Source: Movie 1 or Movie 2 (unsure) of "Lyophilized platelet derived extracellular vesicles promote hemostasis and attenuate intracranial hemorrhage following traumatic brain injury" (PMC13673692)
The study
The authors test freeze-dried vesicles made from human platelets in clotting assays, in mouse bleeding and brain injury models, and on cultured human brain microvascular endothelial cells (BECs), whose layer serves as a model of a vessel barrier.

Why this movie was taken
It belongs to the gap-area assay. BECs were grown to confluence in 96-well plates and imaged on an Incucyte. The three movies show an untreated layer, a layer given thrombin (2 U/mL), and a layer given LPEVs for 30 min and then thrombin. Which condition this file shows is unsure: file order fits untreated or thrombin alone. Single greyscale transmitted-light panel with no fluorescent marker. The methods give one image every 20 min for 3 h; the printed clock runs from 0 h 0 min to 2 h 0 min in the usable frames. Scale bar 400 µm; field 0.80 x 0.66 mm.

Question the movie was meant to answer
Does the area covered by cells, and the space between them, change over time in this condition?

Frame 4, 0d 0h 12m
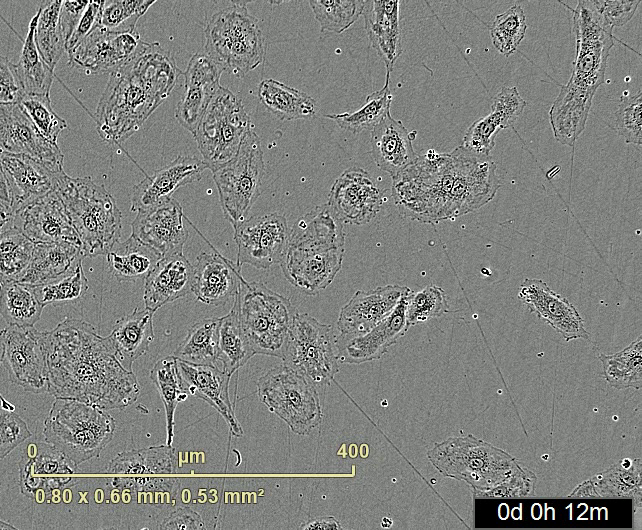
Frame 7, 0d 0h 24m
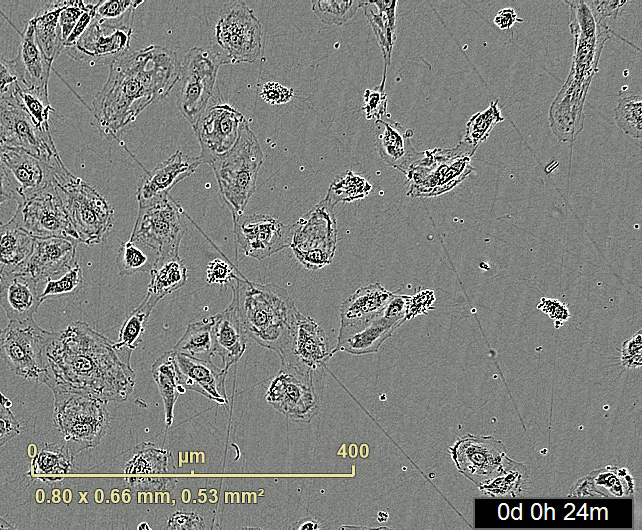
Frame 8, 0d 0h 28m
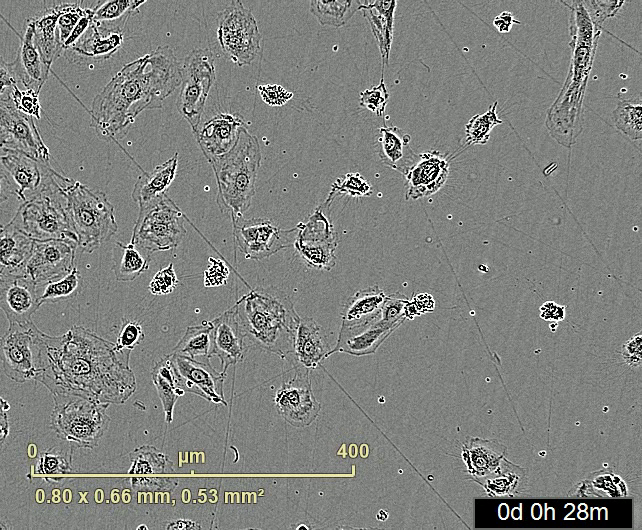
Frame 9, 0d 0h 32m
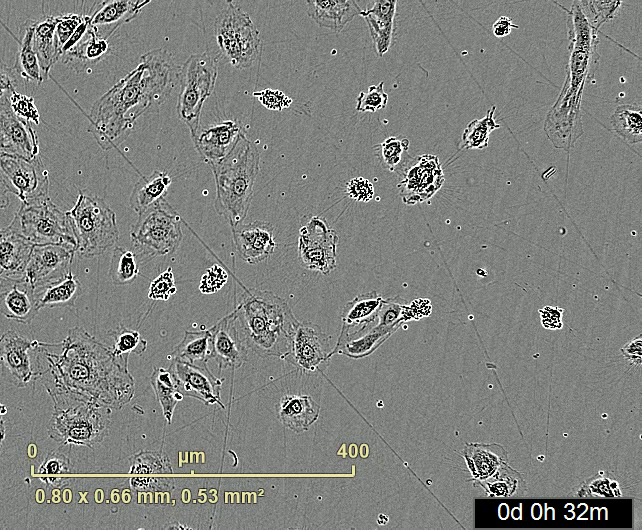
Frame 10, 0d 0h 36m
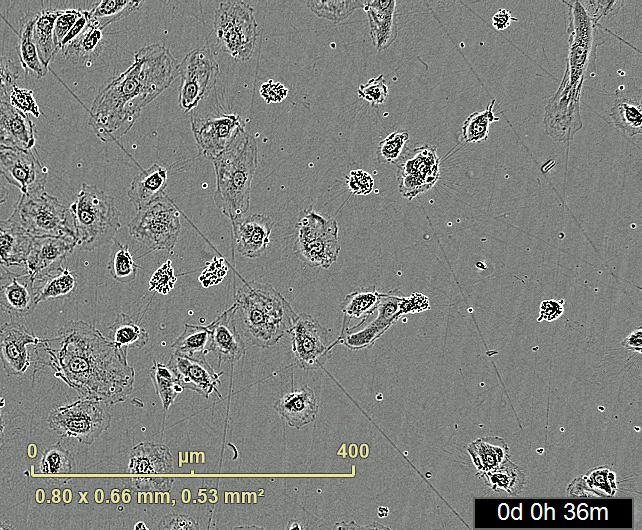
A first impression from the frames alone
Two kinds of contraction side by side: the earliest contractor stays smooth and recovers gradually, while later ones turn knobbly and stay locked. Seen: the small border cell thickens first (12-20 min) and becomes compact with a mostly smooth outline. It grows a skirt gradually from about 48-56 min. Its two neighbours shrink slightly later, turn knobbly within about one frame (24-28 min), and stay locked for at least 40 min longer. Order of contraction therefore does not set order of recovery here. Inference: contraction may split into a smooth branch that keeps some cortex-membrane or matrix attachment and a blebbing branch that loses it. Entry into the blebbing branch, more than time since contraction, would then set the delay.

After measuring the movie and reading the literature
Knobbly contracted vessel cells re-spread later than smooth ones
In one movie that probably shows a thrombin-treated brain vessel cell layer, 8 of 8 contracted cells covered in knobs began flattening later than 12 of 12 smoother contracted cells when read by eye, but they had also shrunk more, and the knobs look like a temporary state rather than a separate fixed path.

What cannot be settled comes first. No marker or inhibitor exists here, so blebs, contractility and attachment loss are inferences, and knobs are only partly separable from depth of contraction. Eye readings could not be blinded.

The movie is very probably thrombin alone: cells contract within half an hour and partly re-spread, while MOESM1 stays confluent, matching the legends.

The reader's trio is real. The border cell becomes a smooth body with a tail by 16-20 min and grows a skirt from about 48 min. Its two neighbours, condensing one or two frames later, are knobbly by 24-28 min; one flattens at 72-76 min, the other at 116-120. 'Locked' is too strong, since three knobbly cells widen meanwhile.

Across the field, 8 of 8 knobbly cells formed a skirt at 72 min or later by eye, one never, against 12 of 12 smoother cells at 32-56 min. A new automatic skirt measure, corrected for focus and neighbours, gives the same direction in six of six settings (p 0.0008-0.017), with exceptions: at the strictest setting 7 of 8 knobbly are late and 11 of 12 smoother are early. Other measures do not agree: radius growth shows no difference (p=0.58), contrast fall p=0.063, and area growth, with failed tracks, no correlation. Contraction time is not significantly related to skirt time (p=0.15).

Knobbly cells also shrink more (p=0.011). Adjusting for minimum radius, the class link stays below 0.05 in only three of six automatic settings, and the first automatic measure loses it (p=0.08 to 0.60); eye times keep it (p=0.001). Many smoother cells never lost their whole sheet. Depth of retraction therefore remains a strong rival.

The two-branch idea fits less well. One MOESM3 cell is compact and mostly smooth, turns knobbly for half an hour, then flattens; two main-movie cells pass from knobs through a smooth thick body. Knobbly looks like a state that cells enter and leave. Seven of eight recover, so most are not dying.

The source text reports covered area only; its figure images could not be opened. The nearest paper opened, PMC7303175, has some endothelial cells blebbing while stress fibres form after combretastatin; thrombin-driven blebbing is known in breast cancer cells. What is left is the timing link, in one field of 20 cells: a new case of a known kind.

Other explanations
(1) Depth or completeness of retraction (about 45% as the main cause; overlaps the main explanation). For: knobbly cells reach a smaller radius (p=0.011); smaller radius goes with later skirts (rho -0.62, p=0.003); many smooth cells never lose all their sheet. Adjusted for minimum and initial radius and contraction time, first automatic skirt time is weak for class (r=0.44, p=0.08) and absent for the image measure (r=0.14, p=0.60); in cells of minimum radius <=20 px it also fails after adjustment (p=0.29-0.42). Second automatic version, adjusted for minimum radius: class p=0.32, 0.068, 0.018, 0.080, 0.011, 0.004 and image measure p=0.19, 0.029, 0.005, 0.25, 0.024, <0.001 over the six settings. Against: by-eye times keep the link (r=0.72, p=0.001), and the size-matched groups (7 vs 5 cells) do not overlap by eye, 72-124 vs 36-56 (p=0.006; automatic p=0.049).
(2) Detection bias beside knobs: affects the algorithms; unlikely where the knobbly edge meets bare substrate (10%).
(3) Dying cells: 7 of 8 recover; possible only for K2 (5%).
(4) Focus artefact: cells in the same frame differ for 40+ min (2%).
(5) Mitotic rounding: no division seen in the tracked cells (2%).

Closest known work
Nearest opened: PMC7303175. Combretastatin phosphate contracts endothelial cells by Rho/ROCK; stress fibres form and in 'some cells' a blebbing shape with disrupted focal adhesions. Same: two shapes side by side in contracted endothelium. Differs: drug; no recovery time per cell in the passages read. What is left as new: the timing link between knobbly shape and late skirt, and the smooth-to-knobbly switch, in thrombin-type conditions.
PMC7339229 (opened): cites combretastatin inducing either blebbing or stress fibres in human endothelium; a related agent's blebbing needs Rho/ROCK and FAK.
PMC9016622 (opened): thrombin via PAR1 gives myosin-dependent blebbing in MDA-MB-231 cells, with unexplained variation in the fraction. Same agonist, cancer cells.
PMC10778383 (opened): about 30% of HT1080 cells bleb reversibly, linked to vimentin distribution.
PMC4320108 (opened): thrombin lowers endothelial lamellipodia and raises stress fibres; no blebbing in passages read.
PMC10165398 (opened): rounding by de-adhesion, slowed so as to avoid blebbing.
PMC3179504 (abstract only): substance P gives rapid, transient ROCK-dependent blebbing in astrocytoma cells.

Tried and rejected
Watershed area recovery: neighbour merging and lost tracks (K1, K7, S4); bright interior vs recovery rho -0.14, p=0.54. Contrast half-fall: K vs S p=0.063; bright fraction vs fall p=0.37; adjusted p 0.16-0.51; rejected since contrast jumps with focus, but it does not support the reading. Radial 25% growth: p=0.58. First automatic skirt: 3 false K times. Second automatic skirt: direction holds in 6 of 6 settings, size-adjusted class link below 0.05 in 3 of 6 and image-measure link in 4 of 6; K6 is read too early in four settings. Two exclusive branches rejected on 1 MOESM3 cell plus K3 and K7. LPEV effect on knobbly frequency not tested: one field per condition, very different densities.

